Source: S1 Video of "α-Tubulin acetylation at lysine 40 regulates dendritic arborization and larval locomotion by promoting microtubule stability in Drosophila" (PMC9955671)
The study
The authors ask what acetylation of α-tubulin at lysine 40 does in Drosophila. They use flies lacking the acetyltransferase Atat and flies with lysine 40 of α1-tubulin mutated, and examine the dendrites of larval class I dendritic arborization (da) sensory neurons, as well as larval behaviour.

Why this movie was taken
It is the control for live imaging of dendrites in intact, ether-anaesthetised larvae; a companion movie shows an atat mutant. The control genotype is 221-Gal4 > mCD8-GFP: a membrane-tethered GFP (green) outlines class I da neurons. There is a single panel. The methods describe confocal Z-stacks of ddaE neurons in abdominal segment 3 (63× oil objective), taken about every 10 s for 10 min; the file has about 153 distinct frames, so the true interval is uncertain. The printed clock runs from 0:00:00 to 0:10:48. Scale bar 30 µm. The caption says third instar, but the text says second instar. No cells are labelled in the frames.

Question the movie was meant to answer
Does the shape of the dendrites and their membrane change over about ten minutes in a control larva, and if so, where and how?

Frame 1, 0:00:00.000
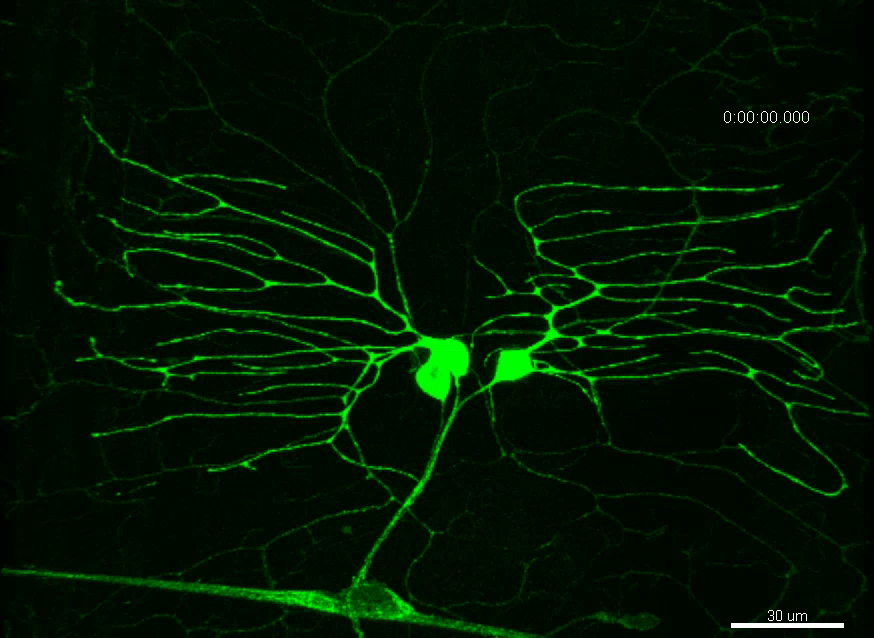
Two class I da neurons, proprioceptors lying just under the larval epidermis, spread comb-like arbors in opposite directions from neighbouring cell bodies. This layout fits ddaD on one side and ddaE on the other, though the frame does not label them. In other work, these dendrites fold as each body segment contracts during crawling, and the resulting signal helps time the wave. Their axons join a shared bundle running toward the central nervous system. The fainter, wide-ranging branches probably belong to a class IV neuron, which 221-Gal4 labels weakly and whose soma may be the second lobe beside one class I cell body. The dim spindle-shaped cell crossed by the bundle is probably the bipolar dendrite neuron.

mCD8-GFP reports membrane, so it shows branch outlines but not the microtubules inside. Atat acetylates lysine 40 of α-tubulin, which faces the microtubule lumen. This control provides the baseline for asking whether losing that mark alters how steady dendrites and their membrane are.

The arbors are already elaborate and look intact: their main branches are continuous and bear long side branches, without widespread beading or fragmentation. Several tips hook, and a few end in small swellings. Whether any are growing or retracting cannot be told from one frame.

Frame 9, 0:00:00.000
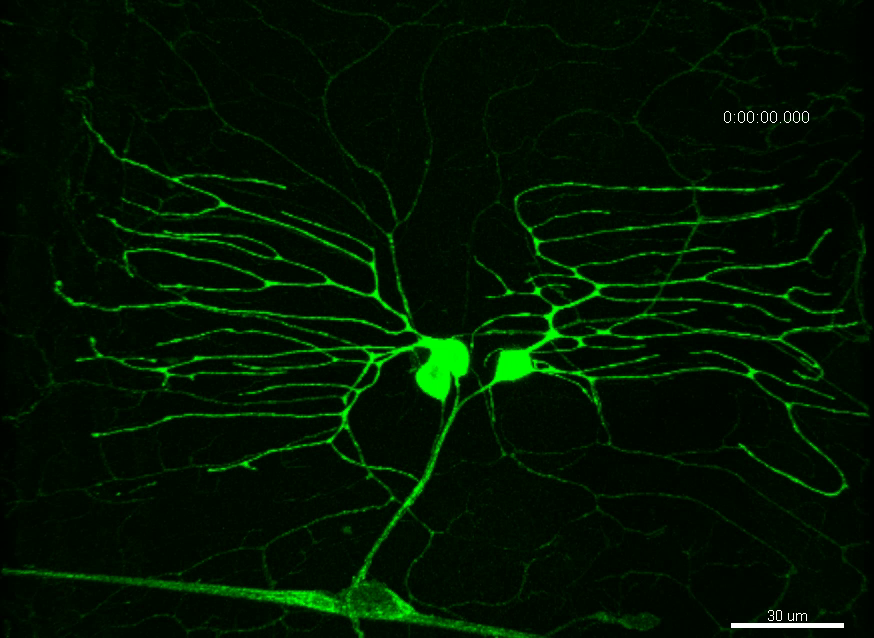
The class I neurons show no growth, retraction or reshaping here. Every main branch, side branch and tip keeps its position and length, as do the hooked tips, small terminal swellings and the weakly labelled, probably class IV branches behind them. The only differences are faint changes in mCD8-GFP signal, too small to count as membrane movement.

This is not yet evidence that control dendrites are stable, because the clock still reads zero and the same time point may simply be being held. The match does set a useful threshold: a real event should be a tip or a patch of membrane that changes by more than this flicker and keeps its new shape over successive time points. Shifts of the whole arbor would more likely come from movement of the larva's body wall than from remodelling by the neuron.

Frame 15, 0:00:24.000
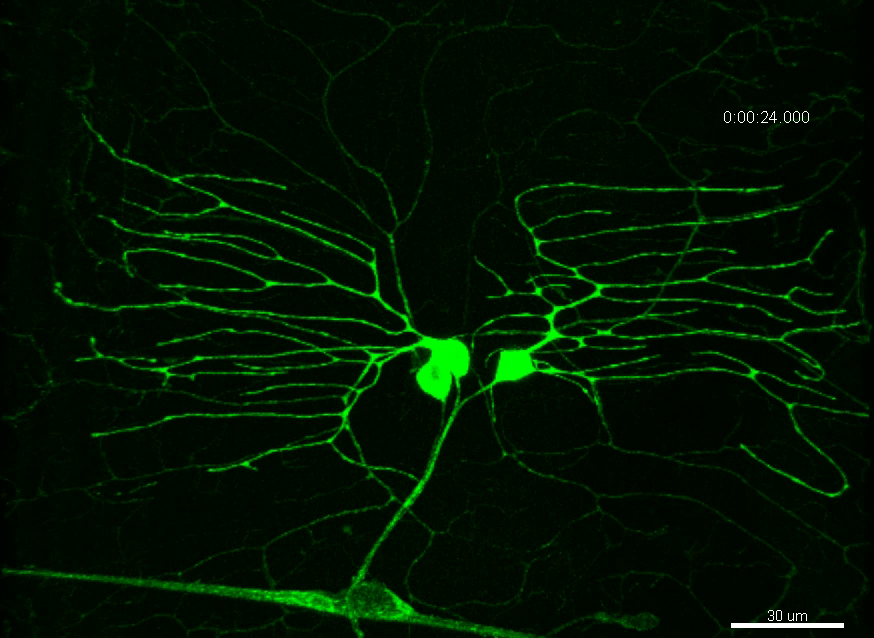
Over the first real interval, 24 s, the control class I neurons keep their shape. Branch points, side branches, hooked tips and terminal swellings all persist, and no tip clearly extends or withdraws. The outer part of one arbor, including its long looped branch, sits roughly half a micrometre farther from its soma, while the opposite arbor barely moves. Nearby weakly labelled, probably class IV branches seem to shift the same way, so slight relaxation or drift of the body wall is more likely than dendrite growth.

Some of those weak branches look fainter, but they keep their course, and a small focus change could explain that. The clock jumps straight from 0 to 24 s, so the earlier match was one held time point, and anything faster than this step would be missed. A stable shape fits mature dendrites supported by microtubules and attached to epidermis, though mCD8-GFP shows neither support directly.

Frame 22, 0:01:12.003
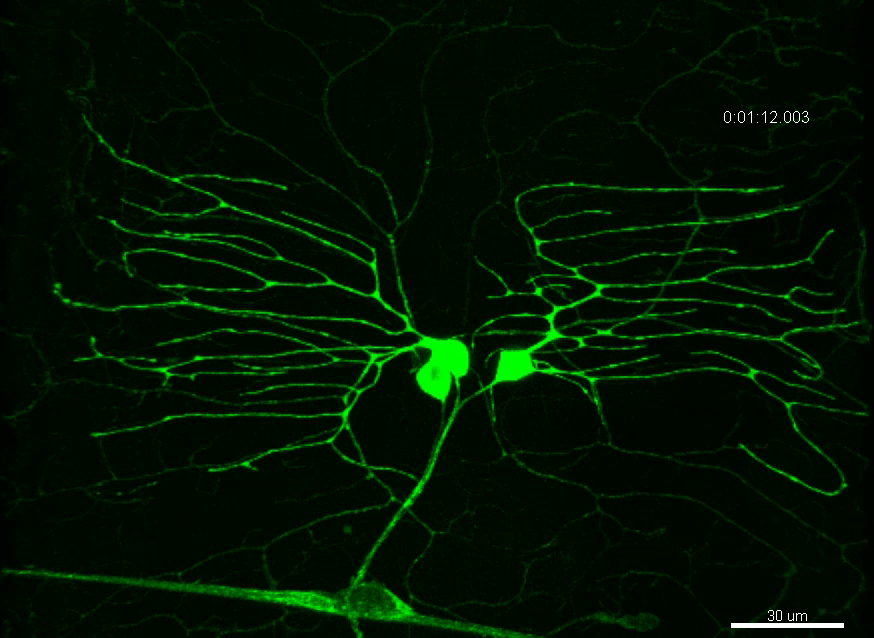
The control class I neurons keep their branching through 48 s more, to 1 min 12 s, but the tissue carrying their outer branches shifts unevenly. In the single cell body's arbor, the long looped branch and the nearby hook, which had moved outward, slide about half a micrometre back toward the soma, and the weakly labelled, probably class IV branches beside them go the same way. The upturned tip farther from the axon bundle stays where it was. Opposed motion within one arbor rules out stage drift and fits local strain of the body wall better than remodelling.

At the far edge of the other arbor, one free tip beside a short upturned twig extends about 0.4 µm from its fork, close to the limit of what can be resolved, as the probably class IV fork next to it also moves outward. In other work, class I dendrites set their main pattern in the embryo and then mostly scale with the larva, with very few new branches (PMC7837678). Elsewhere the tips look quiet, probably because microtubules and attachment to epidermis and matrix hold the branches.

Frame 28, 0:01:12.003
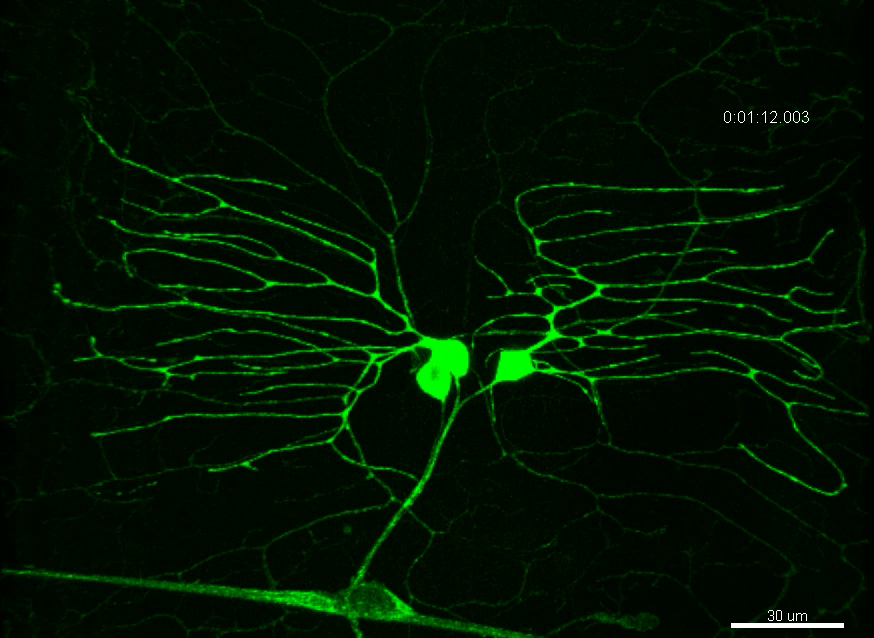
The class I neurons show no change, and none is expected, because the clock still reads 1 min 12 s and this is probably the same time point held on display. Every side branch, hooked tip and terminal swelling keeps its place, including the fine distal tips of the arbor beside the two-lobed cell-body cluster. The slight differences in mCD8-GFP signal there and along the weakly labelled, probably class IV branches therefore reflect image noise or compression rather than membrane moving within the dendrite.

The match adds nothing to the case for stable control dendrites, which still rests on the 72 s of real time elapsed. It does confirm that small changes in brightness along a thin branch should not be read as swelling, thinning or membrane transport unless they persist when the clock advances.

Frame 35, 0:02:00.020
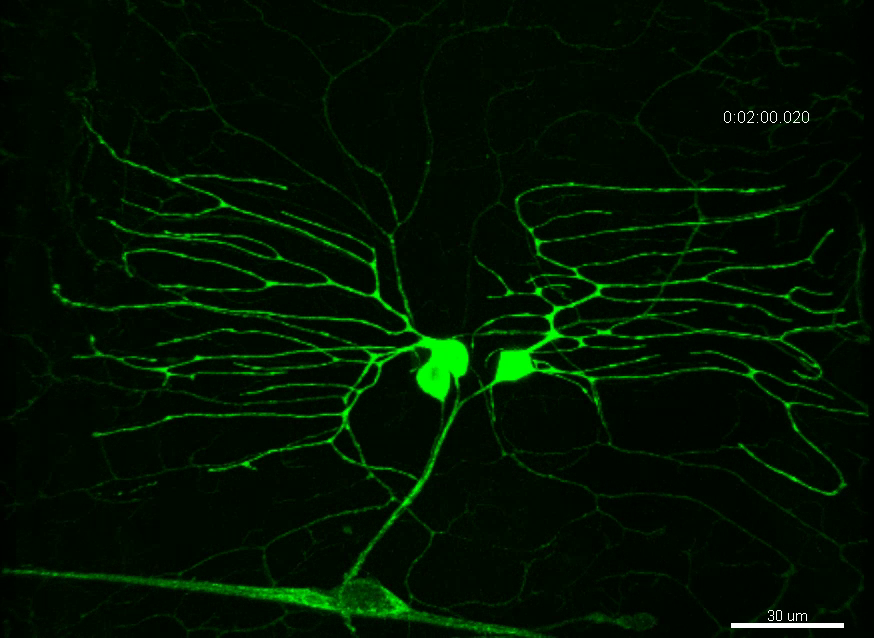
The deeper tissue jolts between 1 min 12 s and 2 min, and the outermost class I dendrites on that side are pulled with it. The bipolar, probably bd, neuron and the adjoining bundle end move about 2 µm, sideways toward the two-lobed cluster's arbor and partly toward the class I cell bodies; most of this comes in the first 24 s. Near those bodies the bundle barely moves, which rules out stage drift. In other work, the dbd dendrites span the segment parallel to the major muscles (PMC4506125), so a weak residual muscle contraction is a likely cause, though muscle is unlabelled.

In the same 24 s, the free tip beside the upturned twig at this arbor's far edge lengthens from about 6.7 to 7.4 µm beyond its fork, then shortens to about 6.9 µm. The probably class IV fork next to it jumps outward by about a micrometre and then swings away from the bipolar neuron. Tip and tissue move together, so stretch is more likely than growth, which the marker cannot exclude. The inner branches, forks and most tips stay in place, so attachment probably keeps much of the strain near the edge.

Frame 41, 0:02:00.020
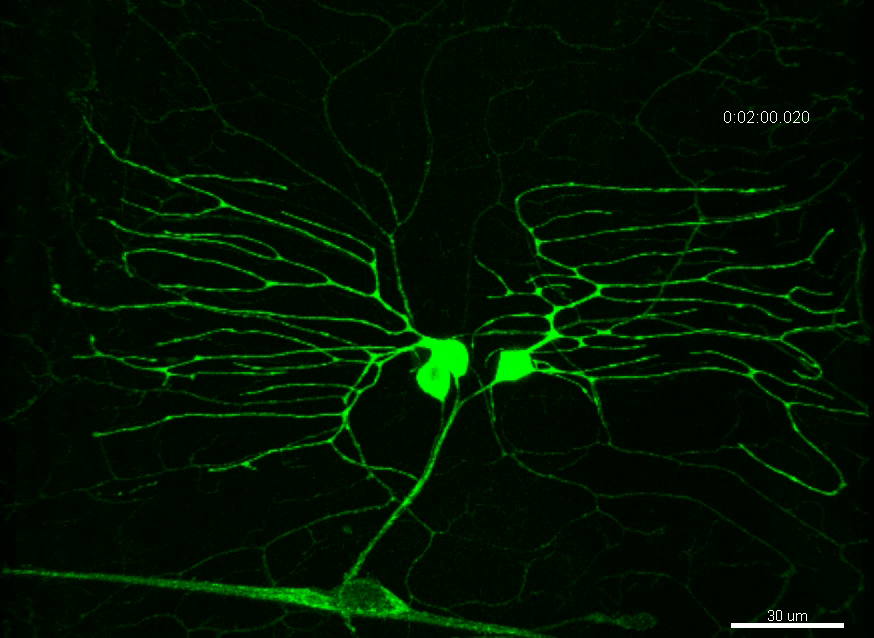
The class I neurons show no change, and no biological time has demonstrably passed: the clock still reads 2 min, so this is most likely the same time point held on display. In the distal arbor beside the two-lobed cell-body cluster, the hooked tips, terminal swellings and short side twigs keep their shape and length. The bipolar, probably bd, neuron and the axon bundle also stay where the last shift left them. Because the clock has not moved, this cannot show whether that body-wall movement has stopped, will continue or will reverse.

The faint differences in mCD8-GFP signal along thin tips and weakly labelled, probably class IV branches are flicker rather than membrane redistribution. The evidence for stable control dendrites therefore still covers only two minutes, and says nothing new about how microtubules or attachment to epidermis might hold the branches.

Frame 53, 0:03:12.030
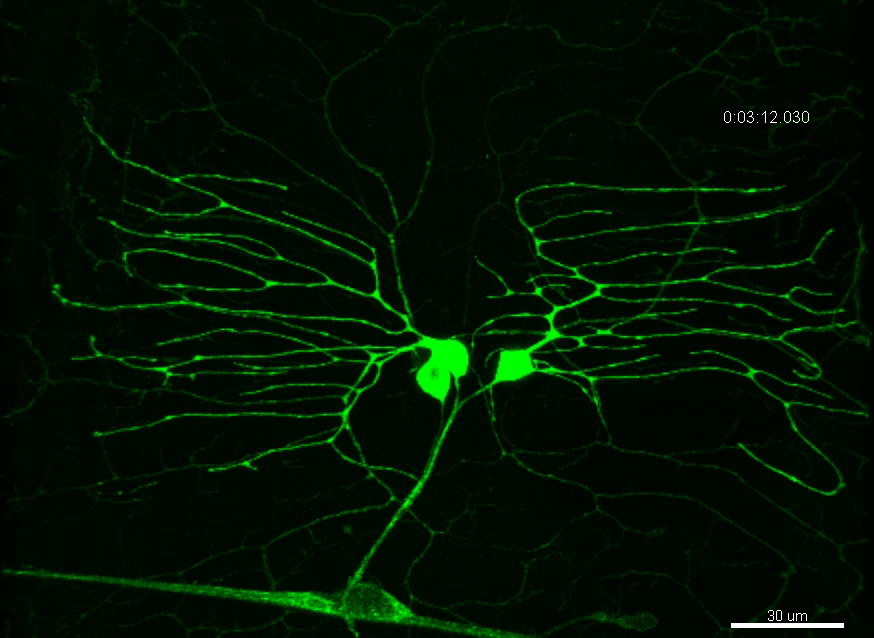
The control class I dendrites keep their architecture through 3 min 12 s, while the deeper tissue moves back the other way. The bipolar, probably bd, neuron slips about 1.5 µm, partly back sideways and mostly away from the class I cell bodies, in two steps of about 1 and 0.8 µm over the first 48 s, and then pauses. Its sideways displacement is only partly undone. A reversal in steps suits relaxation after a weak contraction, or settling of the body wall, better than stage drift.

At the far edge of the two-lobed cluster's arbor, the tip beside the upturned twig lengthens again, from about 6.9 to 7.3 µm beyond its fork, and stays there as the neighbouring probably class IV fork resettles. The lengthening no longer follows the bipolar neuron, so lasting local stretch is likely, though slight growth is possible. The loop on the other side creeps about 0.3 µm toward its soma with the tissue around it. Other side branches, short twigs and the forked tip nearest the bundle keep their lengths, without lasting swelling, so most of the arbor stays insulated from this movement.

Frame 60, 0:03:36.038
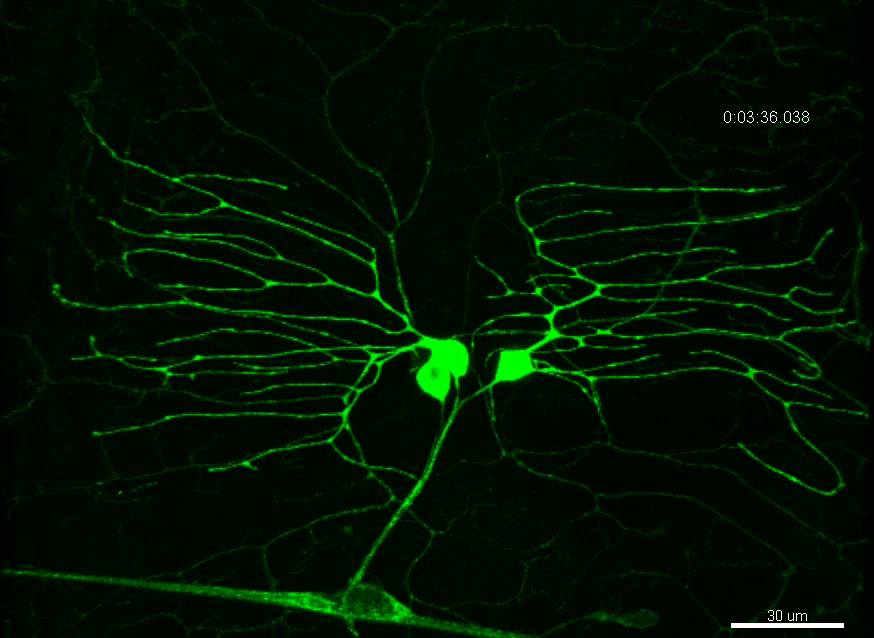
The control class I neurons hold their shape through another 24 s, to 3 min 36 s, and the deeper tissue is now almost still as well. The bipolar, probably bd, neuron and the adjoining end of the axon bundle shift by no more than about half a micrometre, much less than in the two earlier displacements. The body wall is therefore moving in small episodes rather than drifting steadily, and this interval scarcely tests whether the arbors resist movement beneath them.

In the arbor of the single cell body, the short curled twigs close to the soma keep their curvature and branch points, and the long parallel side branches keep their ends and spacing. Slight unevenness of mCD8-GFP along thin branches does not build into a swelling or travel along them. Membrane outline is thus steady at this sampling, though smaller or briefer tip movements could be missed.

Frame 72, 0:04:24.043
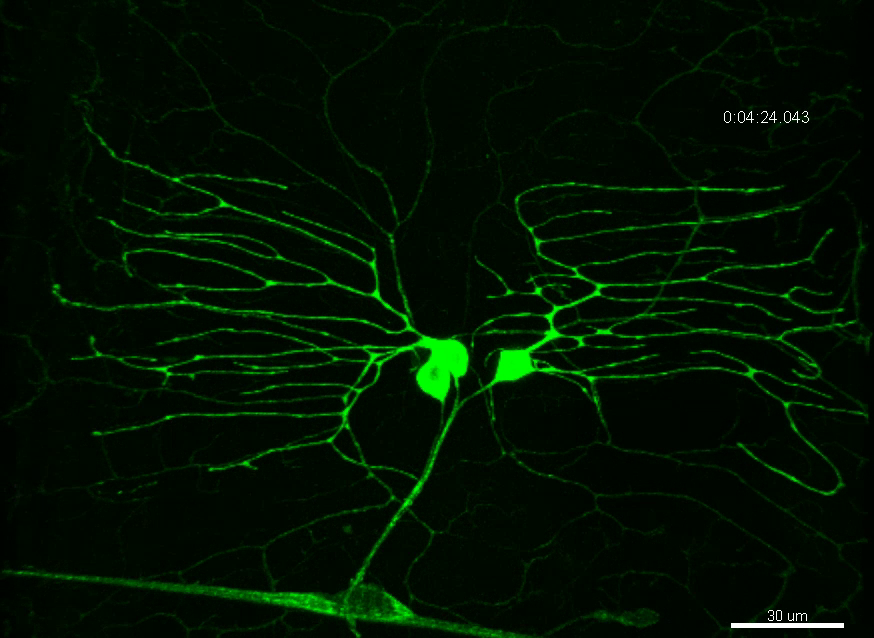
The control class I neurons still do not remodel, and by 4 min 24 s even their finest side twigs look settled. In the arbor beside the two-lobed cluster, the short stubs along the side branches, the upturned twig and the forked tip nearest the bundle all keep their position and length at both 24 s steps. Such stubs are where probing would be expected first: in other work, the actin-rich terminal branchlets of class III da neurons extend and retract within minutes. The stubs here are therefore probably stable short branches, although mCD8-GFP shows neither actin nor microtubules.

The bipolar, probably bd, neuron shifts slightly again, by about a micrometre at most, and its surface signal changes a little, so small tilting or focus change in deeper tissue is likely. Weakly labelled, probably class IV twigs at the edges of the field vary in brightness along fixed paths, which fits that reading better than sprouting.

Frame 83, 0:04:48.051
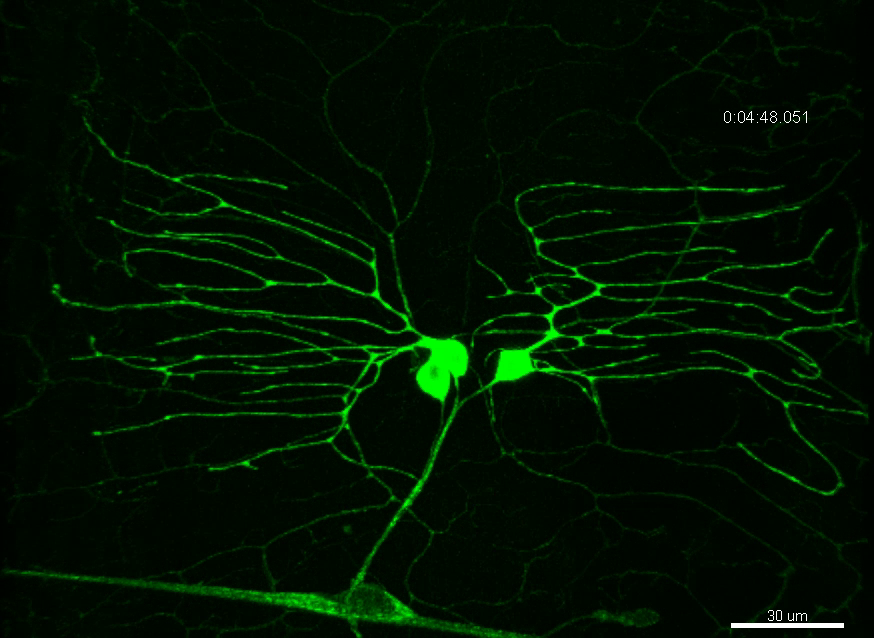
The control class I neurons hold their shape through another 24 s, to 4 min 48 s, with no sign of sister branches meeting or pulling apart. In the arbor beside the two-lobed cluster, the close parallel side branches keep their spacing, free ends and junctions, including the narrow gaps near the soma. In other work, Dscam1 makes sister dendrites repel one another on contact, so touching and withdrawal would be a likely sign of active remodelling. The lack of it here suggests that this spacing is already settled, though the movie does not test Dscam1.

The bipolar, probably bd, neuron and its end of the axon bundle move by less than about a micrometre, sideways and back toward where they began. The far-edge tip that lengthened during the earlier tissue movements keeps that length, so it has not recoiled as the bipolar neuron returns. A few weakly labelled, probably class IV segments near the arbor's edge look fainter along unchanged paths, and mCD8-GFP builds no lasting swelling.

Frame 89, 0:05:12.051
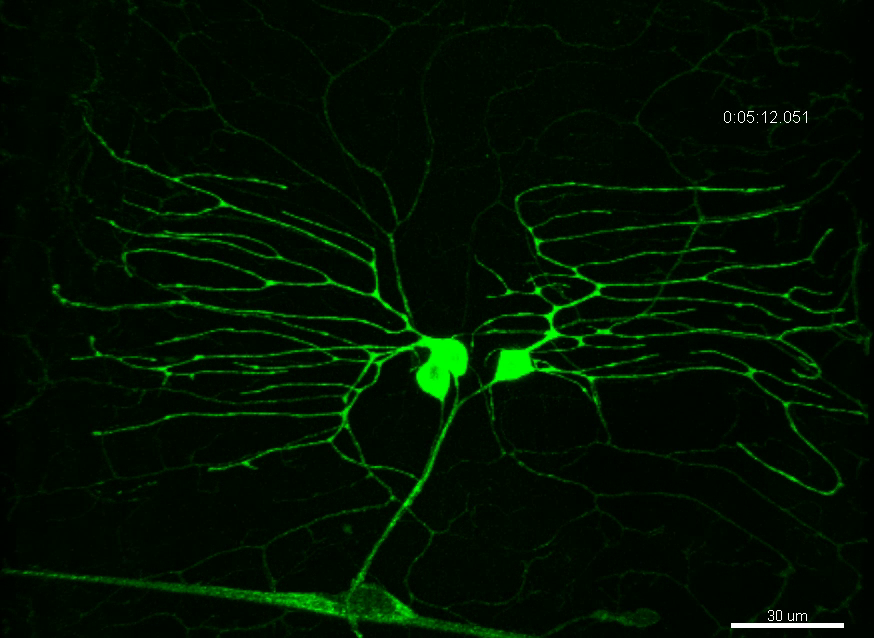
The control class I neurons again keep their shape over 24 s, to 5 min 12 s, including where the dendrites leave the cell bodies. Beside the two-lobed cluster, the thick primary branches and the curved branch that carries the lower side branches keep their course, width and forks. No mCD8-GFP bulge enters them from the soma or travels outward. The bipolar, probably bd, neuron and the axon bundle are also almost still, so this interval places little new mechanical strain on the arbors.

One lobe of the cluster contains a dim patch whose outline alters slightly. It is probably the nucleus, which lacks this membrane marker, and a small focus change would explain the difference. Because the cell bodies are close to saturated, membrane traffic within them cannot be judged. At about half the recording, steadiness extends from fine tips to primary branches, as expected of an established arbor, but its dependence on acetylated microtubules needs the mutant comparison.

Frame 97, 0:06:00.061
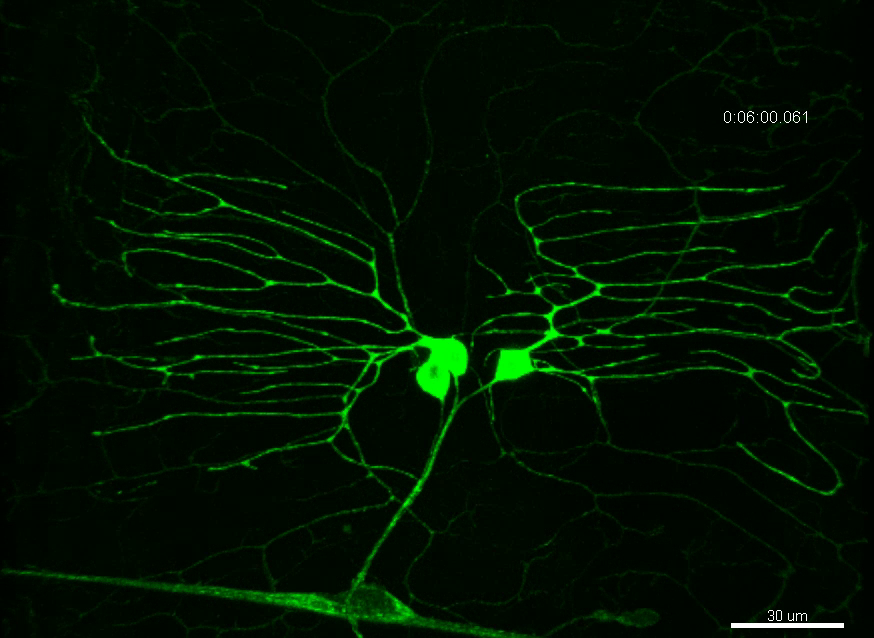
The control class I neurons keep their shape through two more 24 s steps, to 6 min, and their dendrites do not slide past those of the neighbouring neuron. In the arbor of the single cell body, a weakly labelled, probably class IV branch crosses several long side branches, and each crossing stays at the same point along both. The crossings serve as a reference within the tissue that does not depend on drift, so the two neurons' dendrites are probably held in the same epidermal and matrix layer. In other work, da dendrites avoid sister branches and often those of the same class, but freely cross other classes, so no withdrawal is expected here.

The side branches also keep their free ends, and slight mCD8-GFP unevenness along them neither travels nor builds into swellings. The bipolar, probably bd, neuron and axon bundle are nearly still, so this quiet interval hardly tests the arbors' resistance to strain.

